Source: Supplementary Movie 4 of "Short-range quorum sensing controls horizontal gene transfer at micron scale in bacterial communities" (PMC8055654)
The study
The authors grow two Bacillus subtilis genotypes together as a monolayer in microfluidic chambers (100 µm × 60 µm, 0.83 µm high, 37 °C, minimal medium). One side of each chamber opens into a channel with flowing medium. They measure how cells respond to peptide signals at different distances from the cells that make them.

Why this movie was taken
It shows the arbitrium (AimR-AimP) system of phage φ3T, which regulates the lysis-lysogeny decision. Producers make and sense the signal; receivers only sense it. Producers carry constitutive BFP (shown in cyan), receivers constitutive RFP (red). Both carry a GFP reporter (shown in yellow) for activation of the lytic lifestyle; the signal represses this reporter. Three panels show the same chamber: top, BFP and RFP; middle, BFP and GFP; bottom, GFP alone. The printed clock runs from 0 h 0 min to 18 h 50 min. No scale bar is visible in the frames seen.

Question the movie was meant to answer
Where in the chamber is the reporter on or off relative to the two genotypes, and does this change as the cells grow and move?

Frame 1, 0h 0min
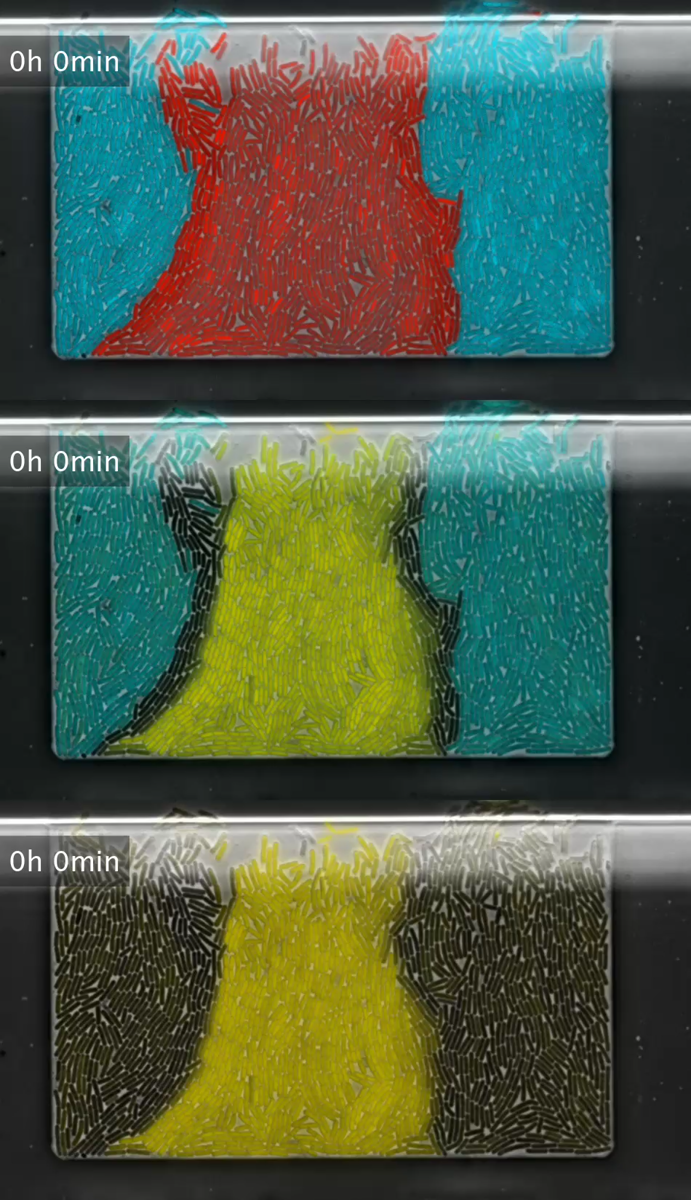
Two *Bacillus subtilis* genotypes share a crowded monolayer, fed from the channel along its open side; growth should push cells toward that opening, where flow removes the excess. From other work, the φ3T receptor AimR drives *aimX* transcription and favours lysis. AimP is secreted, trimmed to a short peptide and imported through the oligopeptide permease Opp, where it binds AimR and stops that activation, favouring lysogeny (PMC6458997). GFP therefore reports low internal signal, and a GFP-negative receiver marks a place that peptide from producers has reached. The experiment asks how far that is.

The pattern is already established. Producers flank a central block of receivers and are nearly GFP-negative themselves, as expected if they respond to their own AimP. Most receivers express GFP strongly, but those bordering producers are dark along both interfaces. These dark cells carry RFP, somewhat more of it than GFP-bright receivers, so they are receivers and their lost GFP is not a general shutdown of expression. The repressed band is only a few cells wide, roughly 5 µm, and broader near the opening on one side. GFP then rises to its full level within about 2 µm on the left and 4–5 µm on the right, so effective signalling is short-range here, probably because cells take up peptide as it diffuses. In this study's movie of the non-absorbed ComQXP signal, by contrast, receivers respond across tens of micrometres. If the GFP is stable and lost mainly by dilution during growth, the band may also reflect each cell's recent neighbours.

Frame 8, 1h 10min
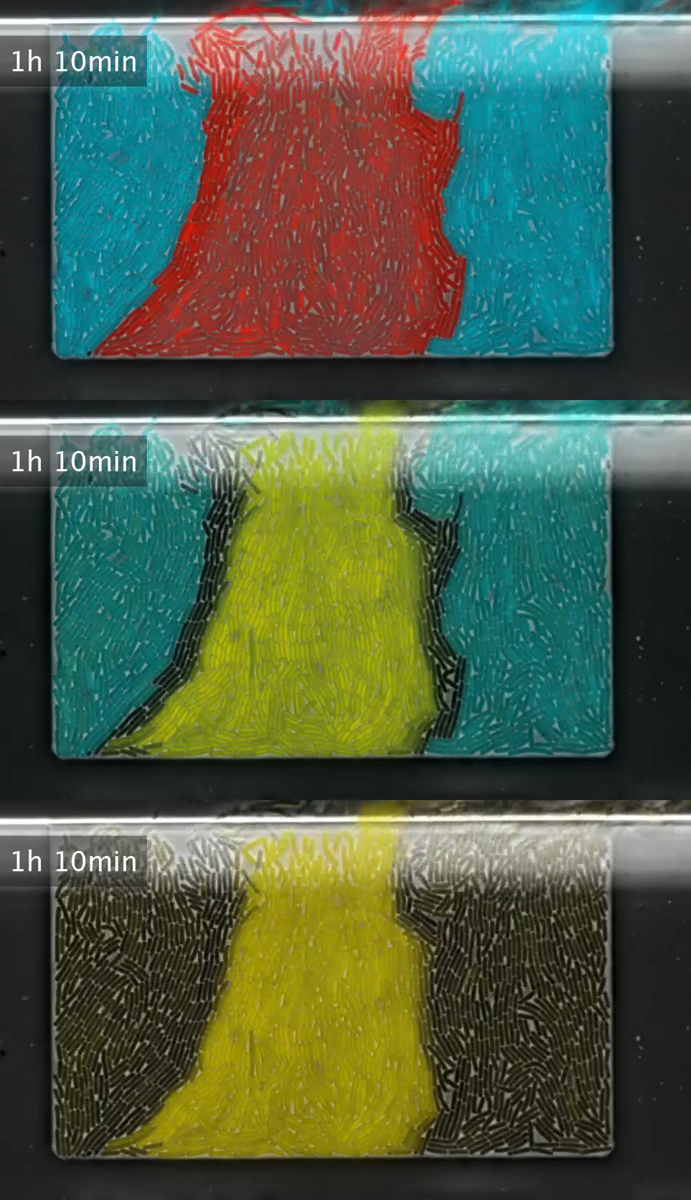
Growth is carrying both genotypes toward the opening while the reporter pattern holds. A step in the right-hand interface travels roughly 15–20 µm toward the channel in 70 min, and receiver cells spill out at the mouth. Producers also take over a little of the back wall beside the receivers.

GFP repression follows the remodelled border: dark receivers still line both sides a few cells deep, including the lobes projecting among producers. The wider dark patch near the left opening was temporary. It was a jammed group of receivers, some shoved crosswise against GFP-bright cells without visibly lighting up, and it has mostly been pushed outward, leaving a narrower band. Those cells may still have been receiving AimP, or GFP may simply lag.

Cells move mainly along the interface, so many probably keep their distance from producers. Stability here therefore fits short-range signalling but does not show how fast a cell switches. No clear switching is visible yet.

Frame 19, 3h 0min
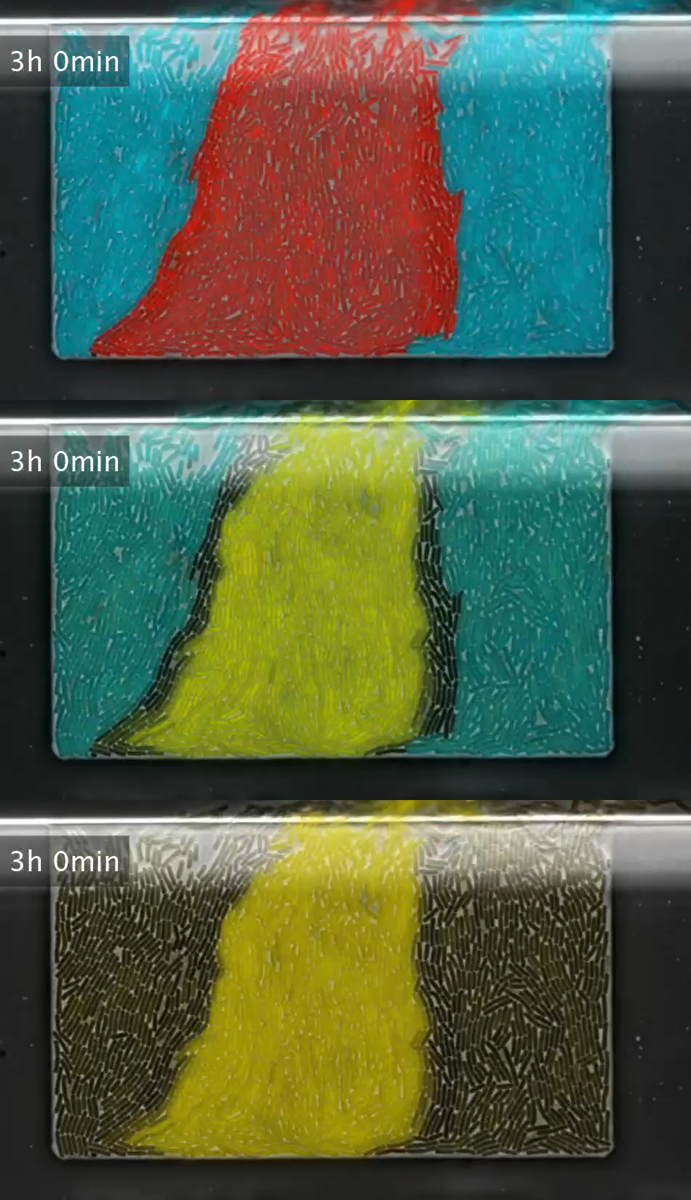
Growth keeps flushing both genotypes toward the opening, and GFP repression is redrawn along the new border. On the right, the receiver lobe near the mouth has been expelled, leaving a straighter interface and a more even dark band. On the left, a bulge of GFP-bright receivers is carried outward past producers and stays bright, with only a few dark cells between.

At the back wall, producers have wedged further beneath the right edge of the receiver block, and dark receivers now extend along the wall ahead of them, where GFP-bright cells lay before. These may be receivers newly repressed by AimP and diluting their GFP, or already dark cells pushed along the wall; lineages would be needed to decide.

Repression thus still reaches only a few cells, even though receivers have had almost three hours beside producers. This argues against AimP steadily accumulating across the chamber and fits a balance of secretion with uptake and loss.

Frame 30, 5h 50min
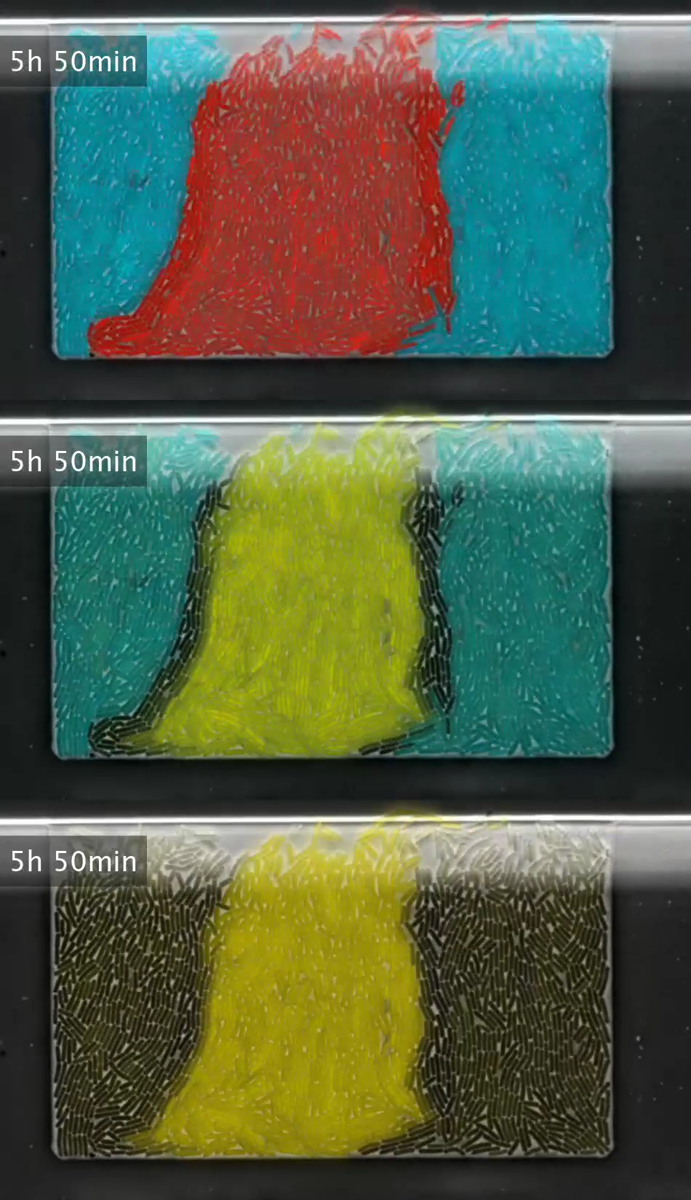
Outflow and growth now compete at the mouth. A patch of receivers about 10 µm deep is lost to the channel, and growth from behind partly refills the gap. Receivers at this ragged front stay GFP-bright and the dark bands behind it persist, so losing cells there does not noticeably change how far AimP acts.

Repression again follows the border. Near the mouth, receivers gain ground on the left, still edged by dark cells. At the left back wall their tip has become a rounded, entirely dark lobe, probably because producers surround much of it. On the right, a few receivers stray among producers and are dark too. Dark receivers wedged crosswise into bright ones stayed dark while pushed outward; switching may lag behind movement.

The printed clock runs out of order, with its hour apparently rounded up after the half hour, so this interval is probably 1 h 50 min and any rates should use that.

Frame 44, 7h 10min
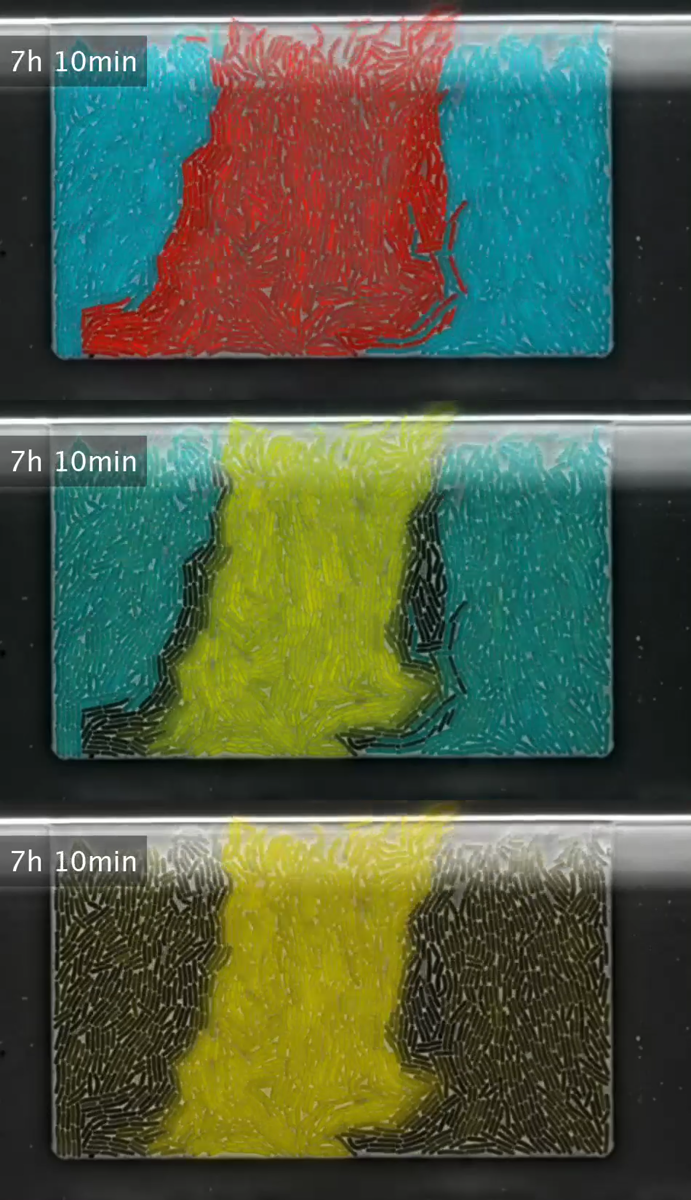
Growth continues to fold the two genotypes into each other near the back wall, and the repressed layer thickens locally without spreading through the receiver block. On the right, GFP-bright receivers hold a pointed bulge toward the producers, with only one or two dark receivers in front. Just channelward of it, the dark band thickens from about 5 to 8–10 µm, because the GFP-bright edge retreats 3–5 µm while the producer border hardly moves. In 2 h 20 min growing cells could dilute much of their GFP, so new repression is plausible here, but dividing dark receivers could also have displaced bright ones. Producers slip between files of receivers at this corner, and the receivers left in thin strands remain dark, as expected where AimP sources lie on several sides.

At the left back wall, the dark lobe widens, pushing a few micrometres into the corner producers while the GFP-bright edge retreats a similar distance. Here too, new repression and displacement by dividing dark cells both fit.

Band width thus depends on local geometry and flow. At the bulge, bright cells so close to producers may be recent arrivals still carrying GFP. With the clock's hour error, this interval is about 2 h 20 min.

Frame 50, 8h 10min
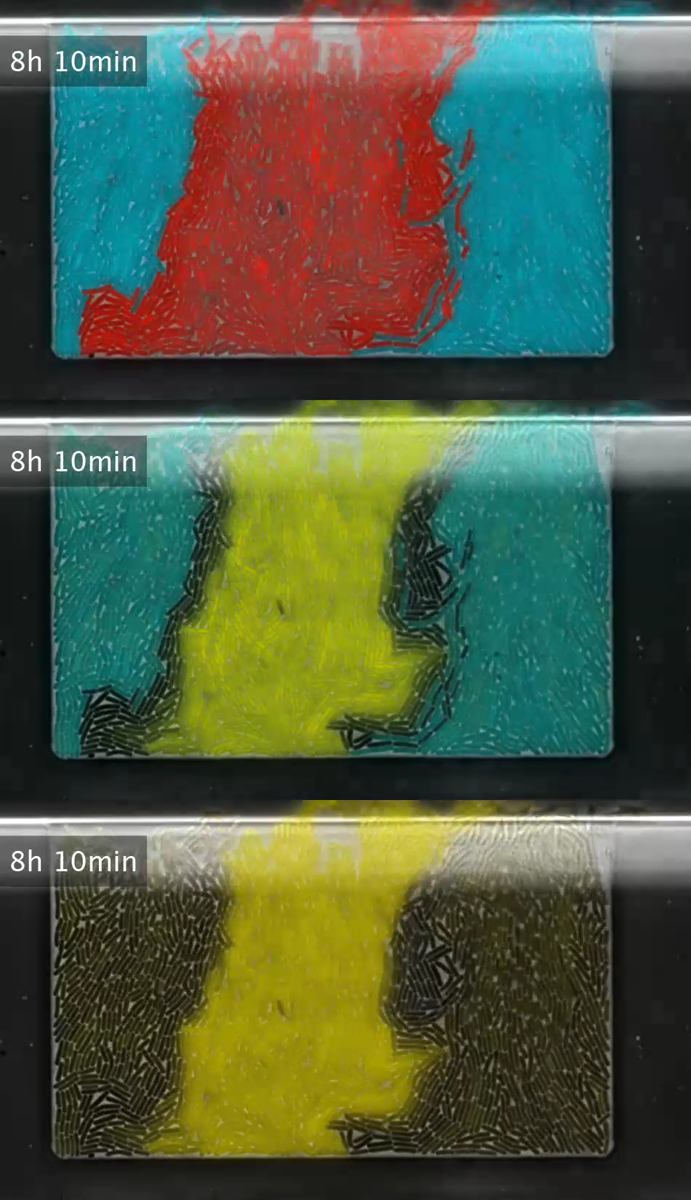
Growth buckles the right flank, and repression widens there without spreading across the block. Dark receivers pile into a disordered, crosswise pocket about 10 µm deep. The pocket deepens mainly at the receivers' expense: the GFP-bright edge retreats about 2–4 µm along it, while the main producer border swells outward by no more than about 1–2 µm. Crowding and division of already dark cells could shove bright ones aside, and an hour also leaves time for some new repression; lineages would be needed to separate these. Its innermost cells may receive AimP, or may not yet have rebuilt GFP.

Dark receiver strands between producers ride roughly 10 µm toward the channel and stay dark. The bright bulge behind the pocket persists for the full hour. Bright cells pushed in from behind probably replenish it, so its survival does not show that any one cell resists AimP.

On the left near the mouth, receivers push into producer territory behind a thicker dark margin; deeper in, a bright shoulder leaves only a thin one. The back-wall lobe grows channelward, still dark. One dark rod-shaped spot inside the bright block lacks RFP too, so it is probably a dead cell or gap rather than a repressed receiver.

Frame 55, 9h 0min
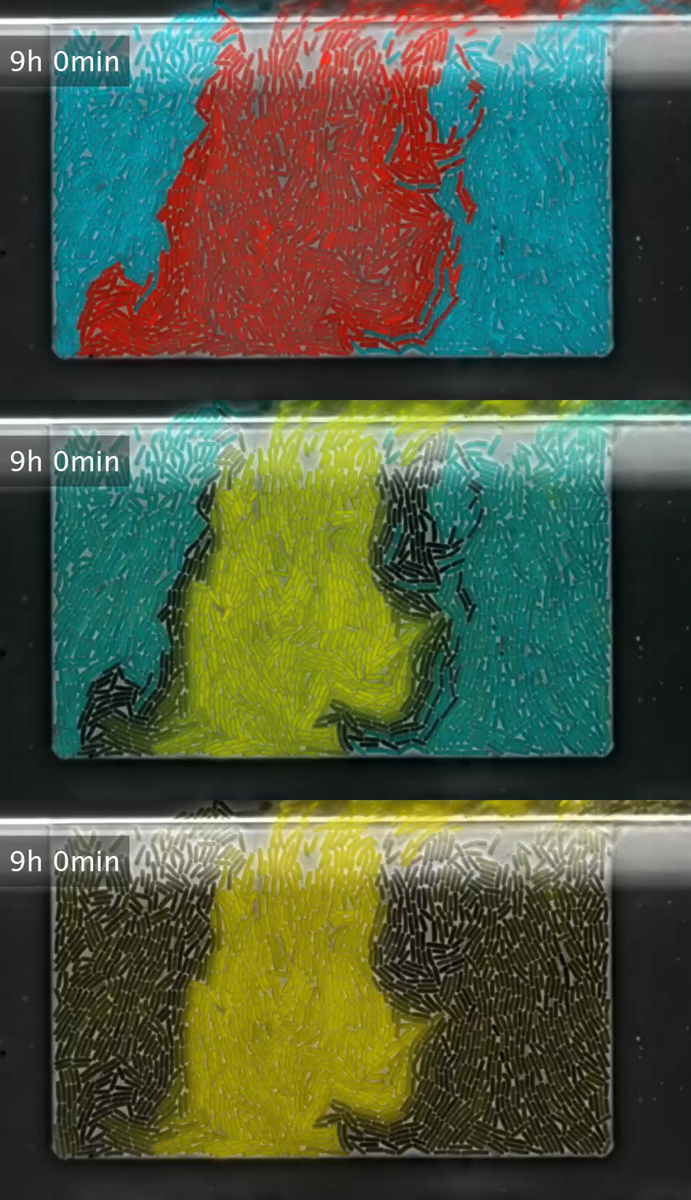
Outward growth now carries the dark pocket on the right toward the mouth. The GFP-bright receivers that fanned across its channel side wash out, and dark ones take their place. GFP is therefore lost there mainly by cell replacement rather than switching. The band at the mouth is still about 10 µm deep, although flow should dilute AimP most there. Producers wedging between the pocket and a receiver strand may supply peptide nearby, or these cells may leave before they rebuild GFP.

Behind the pocket, the bright bulge bends channelward by about 5 µm. Its producer-facing flank gains a dark margin a few cells thick, while its back side pushes into the formerly dark corner. That suggests the bright cells are turning as a group, though some of the thickening could be new repression.

On the left, producers gain ground near the mouth and the dark band thins to about two cells. Receivers with intermediate GFP lie beside the back-wall lobe, consistent with graded signalling or dilution. The block's core remains bright, so AimP's reach stays short.

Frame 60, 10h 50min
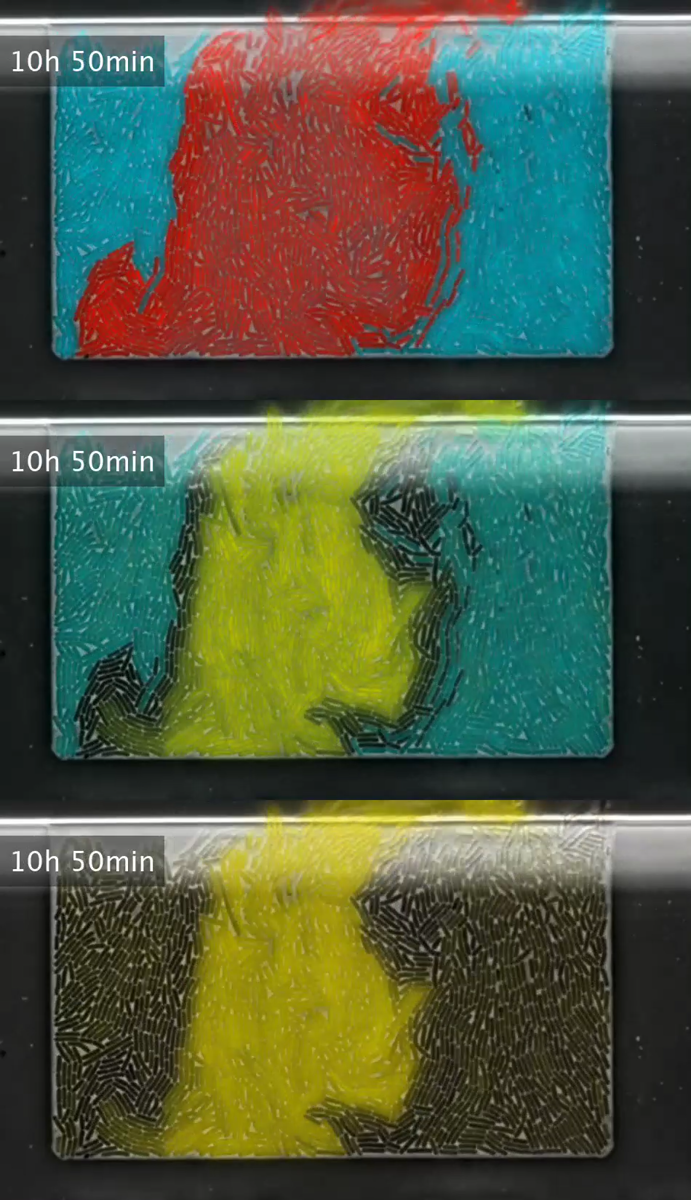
Growth keeps reshaping the repressed layer, and the dark pocket on the right now deepens to roughly 14 µm. Its inner corner presses about 3 µm into the GFP-bright block. A file of producers runs inside this pocket, so its inner receivers have AimP sources closer than the main border, which helps explain a thick dark zone without long-range signalling. Bright receivers fan back across the pocket's channel side, reversing the earlier replacement by dark cells, so GFP there mostly follows who flows past.

Behind the pocket, the bright bulge narrows, shifts toward the channel and withdraws from the producers behind a thicker dark margin. Displacement and new repression both remain possible.

On the left, receivers regain ground near the mouth and their dark band thickens again. The back-wall lobe extends 3–4 µm channelward, still dark, with intermediate-GFP receivers curving in from the block. Producers wedge into the cleft beside it.

With the clock's hour error, this interval is about 50 min.

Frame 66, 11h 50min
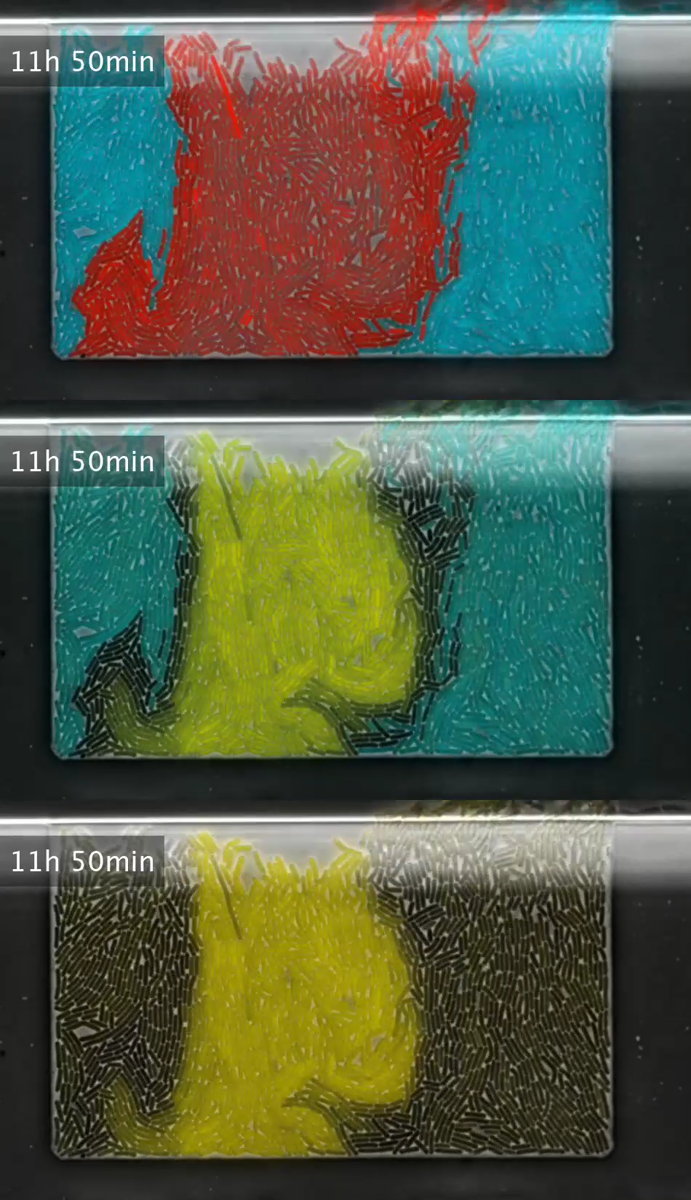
Outflow now shifts the dark pocket on the right as a body. The file of producers inside it breaks up and is mostly swept out, with only a few left near the mouth. GFP-bright receivers advance about 4–6 µm behind it and fill its inner corner, but dark receivers also spread outward toward the producers, so the repressed zone thins only slightly, to about 12–14 µm. Losing most of the internal producers therefore has little visible effect within the hour: displacement explains the moving edge, and the remaining dark cells may not yet have rebuilt GFP.

Deeper in, the pointed bulge rounds into a broad bright lobe. Between it and the bright receivers along the back wall, which gain only a micrometre or two on the dark ones, a thin dark tongue is folded. Its tip looks dim rather than black, perhaps from receivers regaining GFP away from AimP.

In the left lobe, intermediate-GFP receivers curl further into the core, probably carried in, while its edge stays dark.

Receivers detach across the mouth, yet the new front remains bright. One very long receiver persists there among bright neighbours, with GFP about a quarter below theirs and roughly twice their RFP. It is therefore dim rather than fully repressed, and alive. It lay against the dark margin when it first appeared, so it may be a border cell that stopped dividing and kept its history, or be physiologically abnormal.

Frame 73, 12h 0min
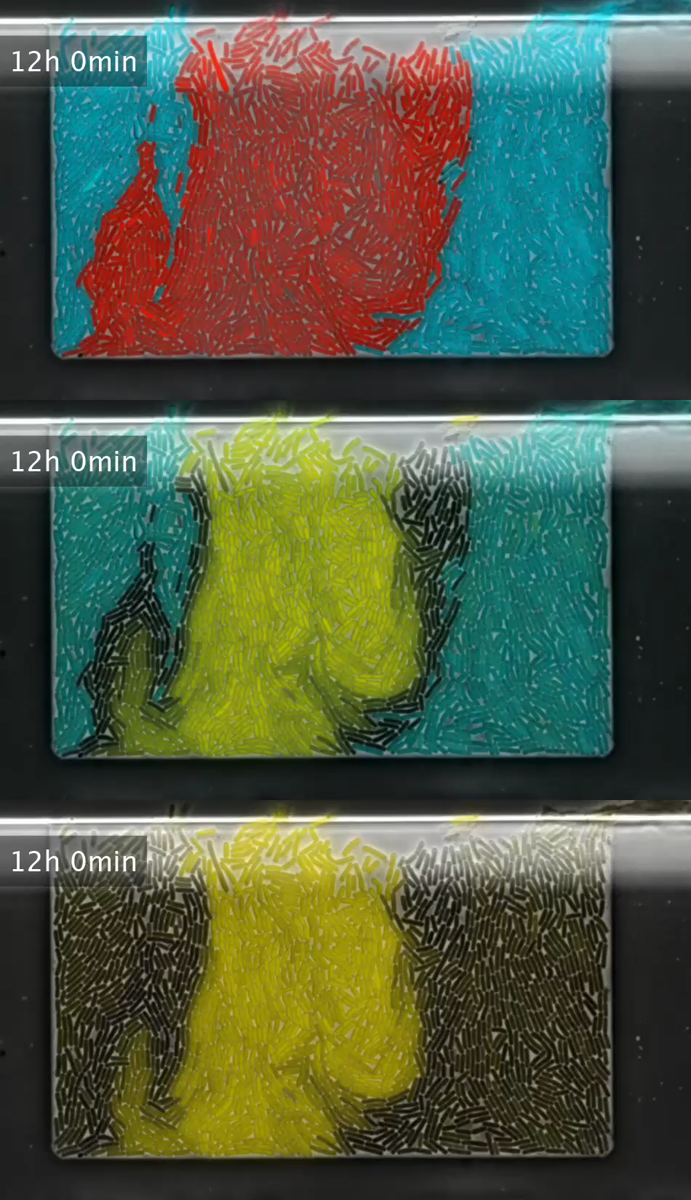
The clearest candidate so far for receivers recovering GFP is the dark tongue folded between bright groups. It stays joined to the repressed border at its base, but grades from dark there through dim to nearly bright at its tip, now drawn into a thin channelward seam. Away from producers, these cells could import less AimP, freeing AimR and rebuilding GFP, although mixing with bright cells could look similar.

The left lobe is drawn about 13 µm channelward into a narrow finger, shedding isolated dark receivers among producers. Intermediate-GFP receivers stream up its core while both flanks stay dark. Even a receiver strip about 12 µm wide is thus not uniformly repressed, though these cells may carry GFP from the block.

On the right, the dark band thins deep in the chamber but stays roughly 12–14 µm deep near the mouth without an obvious internal producer file. Delayed GFP recovery or crowding of dark cells could maintain that depth.

The elongated dim receiver lingers at the mouth, finally shorter, still dimmer in GFP and much brighter in RFP than its neighbours. With the clock error, this interval is about 70 min.

